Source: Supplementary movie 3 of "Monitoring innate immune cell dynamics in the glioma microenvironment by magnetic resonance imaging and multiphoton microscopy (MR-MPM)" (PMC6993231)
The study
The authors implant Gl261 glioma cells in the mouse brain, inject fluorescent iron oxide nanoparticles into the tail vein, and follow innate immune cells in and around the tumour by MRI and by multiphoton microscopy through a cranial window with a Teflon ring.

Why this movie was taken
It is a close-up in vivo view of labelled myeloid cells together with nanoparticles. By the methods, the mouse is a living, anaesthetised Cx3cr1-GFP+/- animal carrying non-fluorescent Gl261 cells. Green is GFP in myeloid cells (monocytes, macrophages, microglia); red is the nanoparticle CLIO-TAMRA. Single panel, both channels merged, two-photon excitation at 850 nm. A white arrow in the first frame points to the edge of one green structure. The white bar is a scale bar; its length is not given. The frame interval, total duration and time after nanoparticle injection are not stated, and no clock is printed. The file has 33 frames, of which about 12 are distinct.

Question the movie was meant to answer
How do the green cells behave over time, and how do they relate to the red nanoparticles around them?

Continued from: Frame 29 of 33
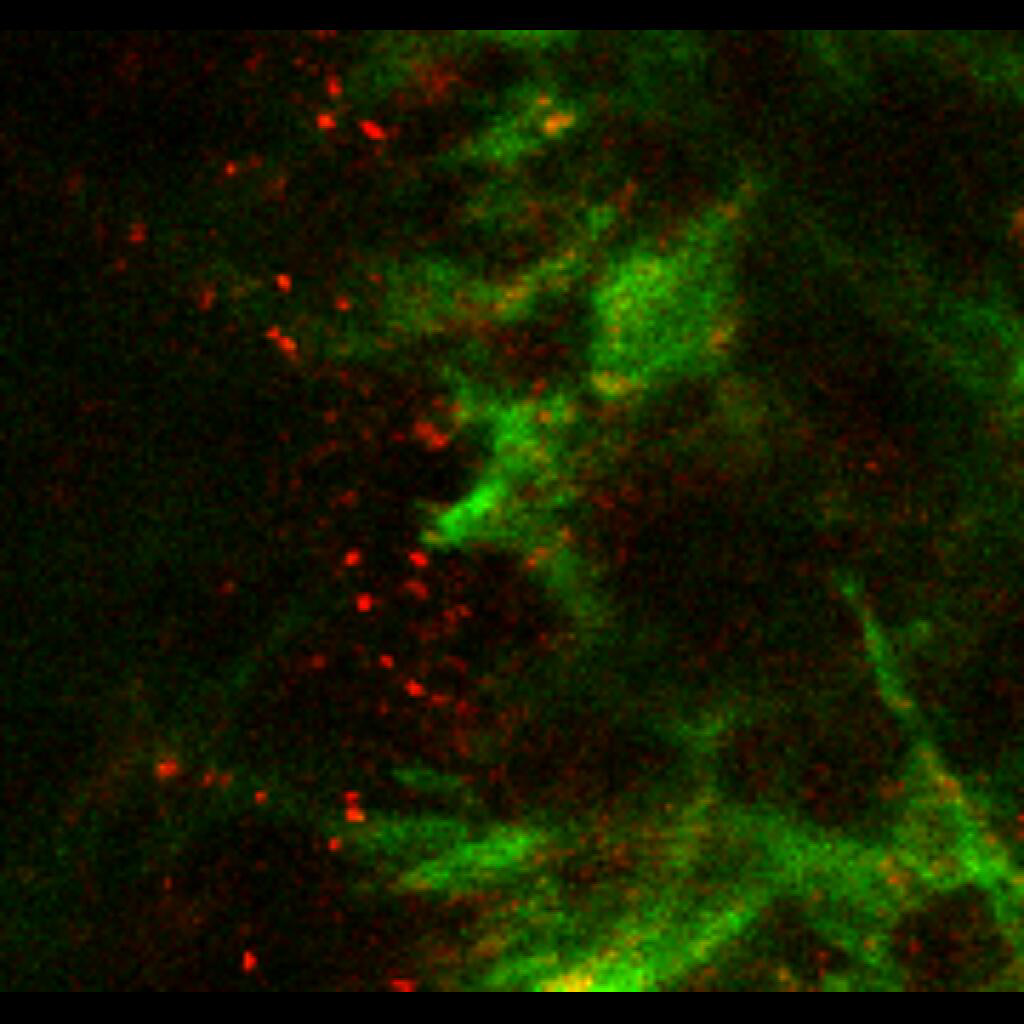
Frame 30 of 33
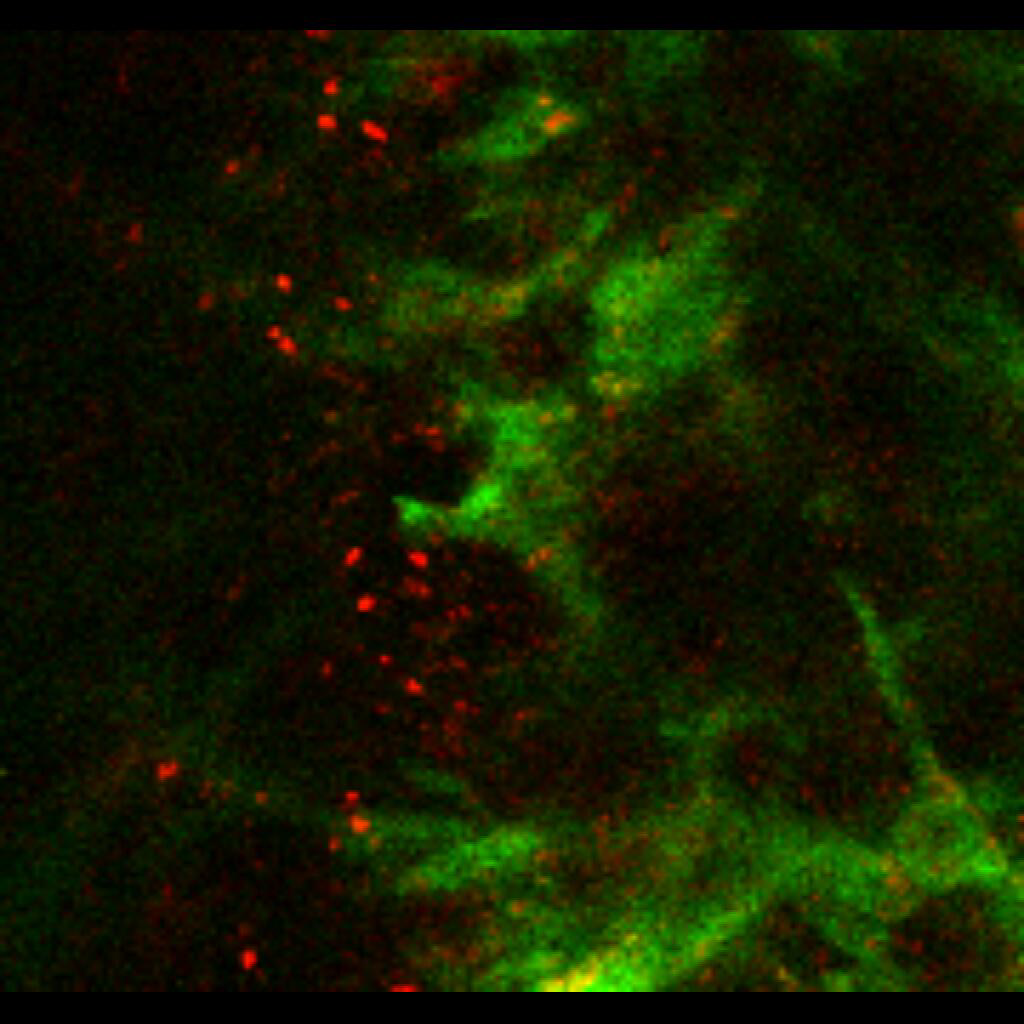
The arrowed myeloid cell advances its leading edge for a third interval, so a real protrusion is now the best reading. The tip reaches further into the GFP-negative territory, about one scale bar beyond its early resting margin, while the cell body, the particle signal in its trailing part and the nearest CLIO-TAMRA clusters hold position. It has also changed direction: a bright, pointed end now sits beyond a thinner neck and passes above the nearest cluster. The lower point that had approached that cluster is gone, and the faint upper prong seen one frame ago lies where the new extension begins. Actin assembly probably favoured that branch while the other withdrew, as in exploratory probing.

The small particle spot that the lower point had overlapped stays where it was, now below the neck in much weaker GFP. The cell did not carry it along, which weakens any idea of steering toward particles or capturing them. The cluster beside the upper flank has dimmed with no matching gain inside the cell, so dispersal or movement out of focus fits better than uptake. The slender process deeper in the network has stopped lengthening, and the dim finger above the lower process is at its shortest and faintest so far.

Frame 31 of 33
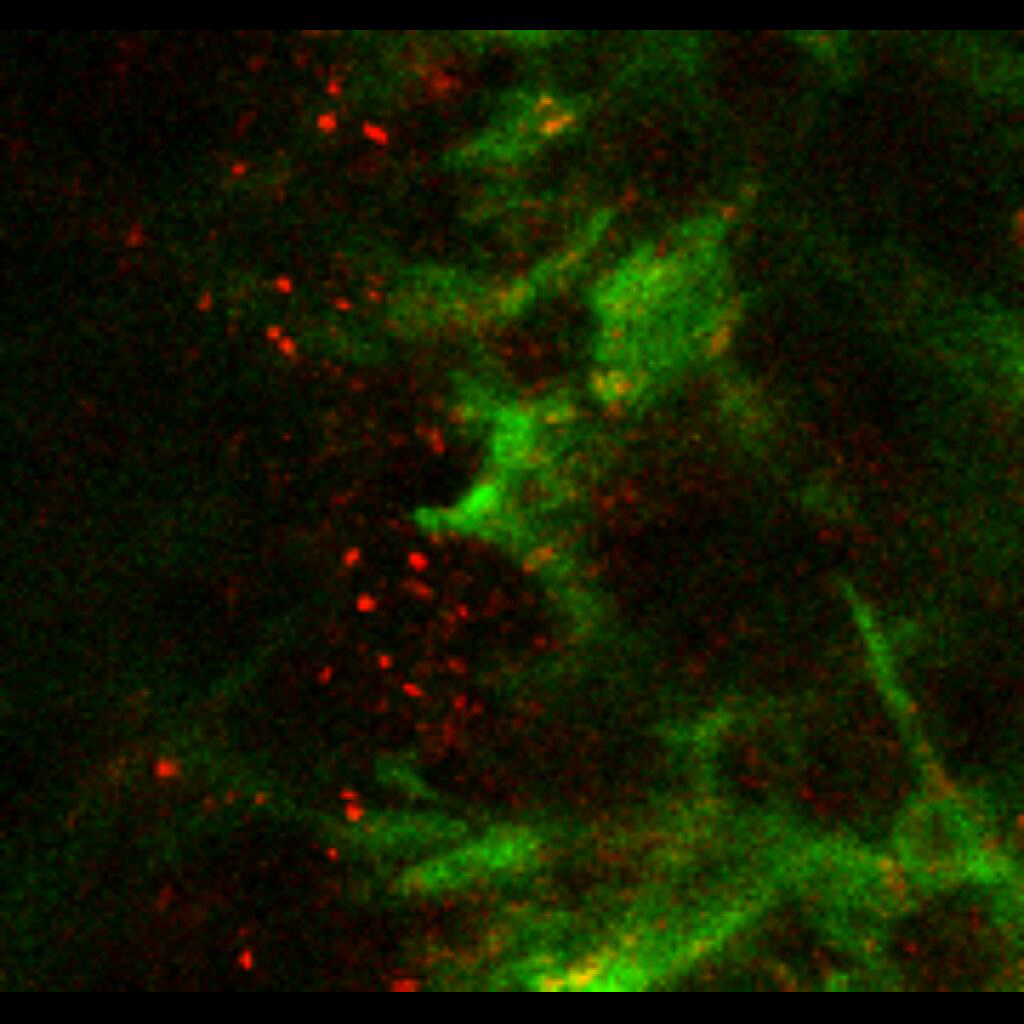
The arrowed myeloid cell now partly withdraws the tip it had been extending. The bright end has pulled back toward the body by about a quarter of the scale bar, the neck behind it looks shorter and thicker, and GFP signal is strongest at the protrusion's base. The cell body, the particle signal in its trailing part and the CLIO-TAMRA clusters below the tip stay put, so tissue drift does not explain this. Slower actin assembly with actomyosin pulling cytoplasm back would, although the tip could also be tilting out of focus. Extension, redirection and partial retraction together fit probing better than migration. No bright cluster comes back with the tip, and the small particle spot it had overlapped remains in place along the protrusion's lower border.

Just above the lower GFP-positive process, the dim finger that had been drawing back reverses. It has brightened, tilted away from the lower process, and reaches further into the particle-rich territory with a slightly forked end. It may be probing again, but one interval cannot exclude a change in depth. The slender process deeper in the network is nearly unchanged.

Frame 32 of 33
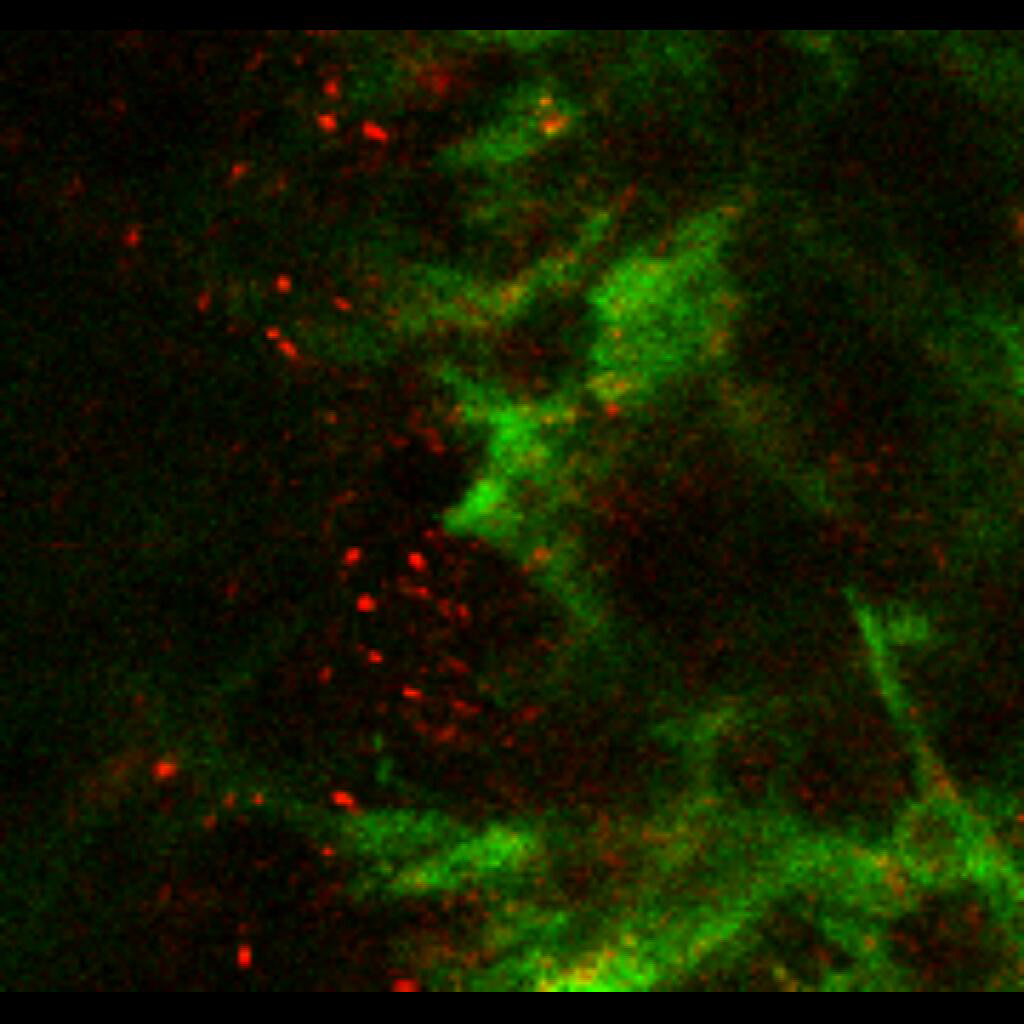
The arrowed myeloid cell continues to withdraw its tip for a second interval: the thin end is gone and a short, blunt wedge remains on the body. The nearest CLIO-TAMRA clusters and the particle signal in its trailing part hold position, so retraction, probably by actin disassembly and actomyosin pulling, now fits better than a brief tilt out of focus. The cell has probed and returned without migrating, and no bright cluster came back with the tip. The small particle spot that the protrusion had overlapped now lies in GFP-negative territory just beyond the wedge, so contact, if it happened, did not lead to capture.

On the same cell's upper side, an arm looks sharper and slightly longer, perhaps a new extension. The slender process deeper in the network shows a clearer side branch, faint one frame ago. It lies where a branch was seen from the start, so this is probably the same branch refilling or returning to the focal plane rather than a new one.

The dim finger above the lower GFP-positive process has collapsed from a forked end to small fragments of a thin line, so it was thinning or is leaving the focal plane. The paired particle spots at that lower tip again appear as one elongated spot, which still fits neighbouring clusters overlapping.

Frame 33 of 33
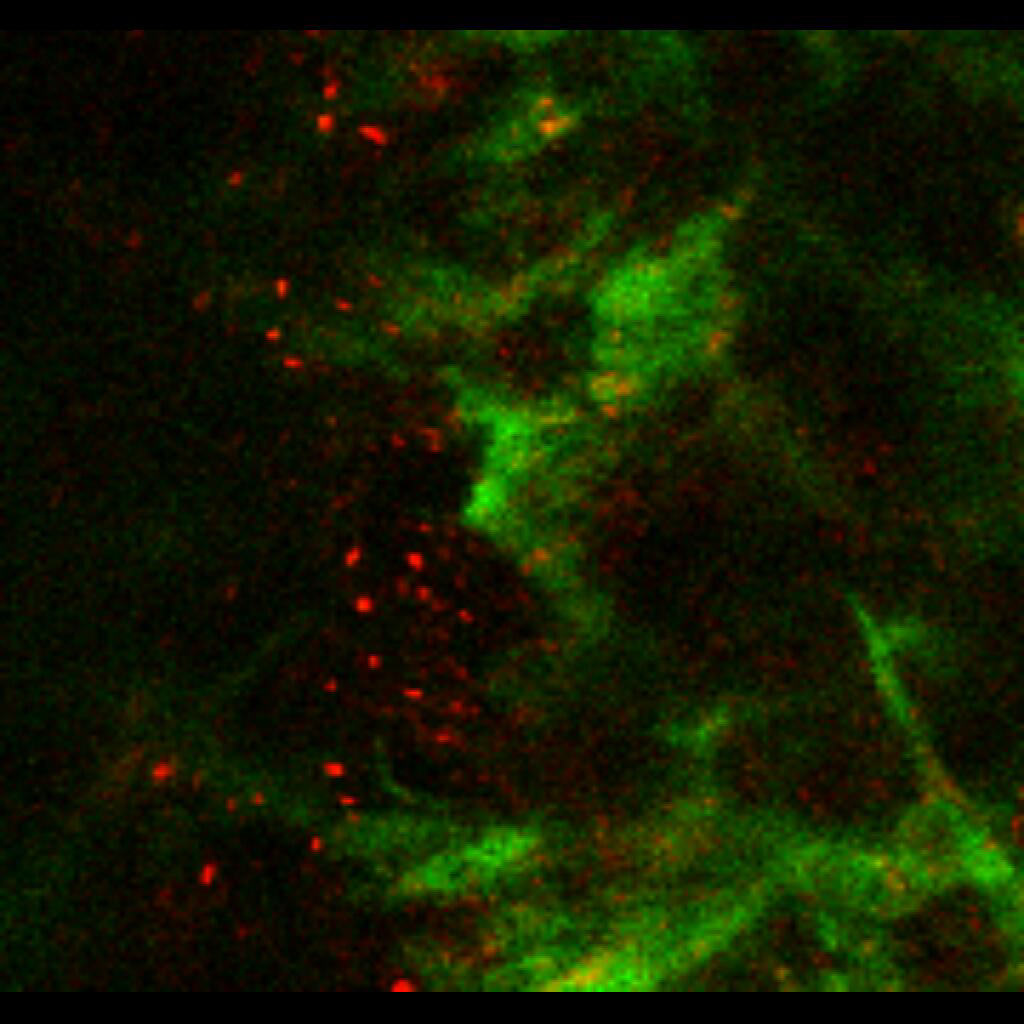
The arrowed myeloid cell withdraws its tip for a third interval, leaving only a small point on an almost smooth margin near its starting position, while the cell body, the particle signal in its trailing part and the nearest CLIO-TAMRA clusters stay put. This supports a completed probing cycle, probably actin-driven extension followed by disassembly and contraction, without migration or visible capture. The small particle spot that the protrusion had overlapped is left behind, now clear of the cell.

Above the lower GFP-positive process, the fragments now join into a thin, curved filament reaching back toward that process, so the former finger probably persists as a fine process moving partly through the focal plane. The slender process deeper in the network keeps its side branch, about as bright as one frame ago, and its main tip still reaches beyond that branch.

The elongated particle signal at the lower tip separates again, with one spot now nearly half a scale bar away, supporting neighbouring clusters over fused cargo. Farther out, one bright spot is lost and another appears some distance away; this could be one cluster moving or two changing depth. Overall, the movie shows anchored cells with probing edges and retained particle signal, but no demonstrated uptake event.

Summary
Cx3cr1-GFP myeloid cells form an anchored network around GFP-negative spaces in the glioma microenvironment. CLIO-TAMRA, given into the blood, appears as discrete clusters in that territory and as weaker signal overlapping several GFP-positive cells. With no clock printed, timing can only be given in frames, and frames 1 to 22 are one held image, so the movie has 12 time points.

Through frame 26 the arrowed margin only fluctuates. GFP concentrates at its point by frame 27, and at frame 28 this cell begins a protrusion, which forks, changes direction and is longest at frame 30, about one scale-bar length beyond its early margin. It withdraws over frames 31–33, leaving a small point. Its body and the particle signal in its trailing part stay put. Local actin assembly, then disassembly and contraction, probably drives this cycle. Other processes change too: a slender process deeper in the network lengthens at frames 28–29 by about 0.7 of the scale bar and keeps most of that gain, while a dim finger above the lower process shortens by a similar amount up to frame 30, extends again at frame 31, then thins to a filament. Most particle clusters stay confined, a few shift locally, and none visibly enters a cell.

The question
The movie answers this partly. On behaviour it is fairly clear: the cells do not migrate, but their processes probe. Frames 28–30 show the arrowed cell's extension and frames 31–33 its retraction, around a fixed body. A contribution from focal depth cannot be excluded, especially for the dim finger. No rate can be given without a frame interval.

On nanoparticles it is incomplete. Signal overlapping GFP-positive bodies from frame 1 to frame 33 fits retained earlier uptake. GFP bleed-through alone does not explain it, because the protrusion has the brightest GFP but less nanoparticle-channel signal than the large body. A single plane cannot prove internalisation, and autofluorescent lysosomes could contribute. After stroke, another injected nanoparticle was found in phagocyte lysosomes, vessel endothelium and the interstitial space (PMC8425862), so the clusters outside GFP-positive cells need not be in one place. Uptake as an event is not shown.

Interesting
First, a small particle spot appears at the very end of the arrowed cell's protrusion at frame 29, stays almost in place as the tip redirects and withdraws, and lies clear of the cell by frames 32–33. The cell may have touched it without engulfing it, or merely passed above or below it. Confidence is moderate for the cycle and for the spot being left behind, low for true contact. Timed z-stacks with labelled tumour cells and vessels would test this.

Second, the slender process ends at a side branch in frames 1–27. Its main tip then grows past the branch, which is faint at frames 30–31; the branch brightens again at frames 32–33 as the main tip slips back slightly. Branches may compete for actin or membrane. Confidence is low, since tilt could mimic it. Volumetric imaging with an actin reporter would help.

Third, a few clusters shift while neighbours hold still. One near the uppermost process moves nearly half a scale bar in two steps, frames 23–25, then stops. This could be vesicle transport inside unlabelled cells. Confidence is low to moderate. Faster three-dimensional tracking with membrane and lysosome labels could distinguish transport from loose extracellular aggregates.

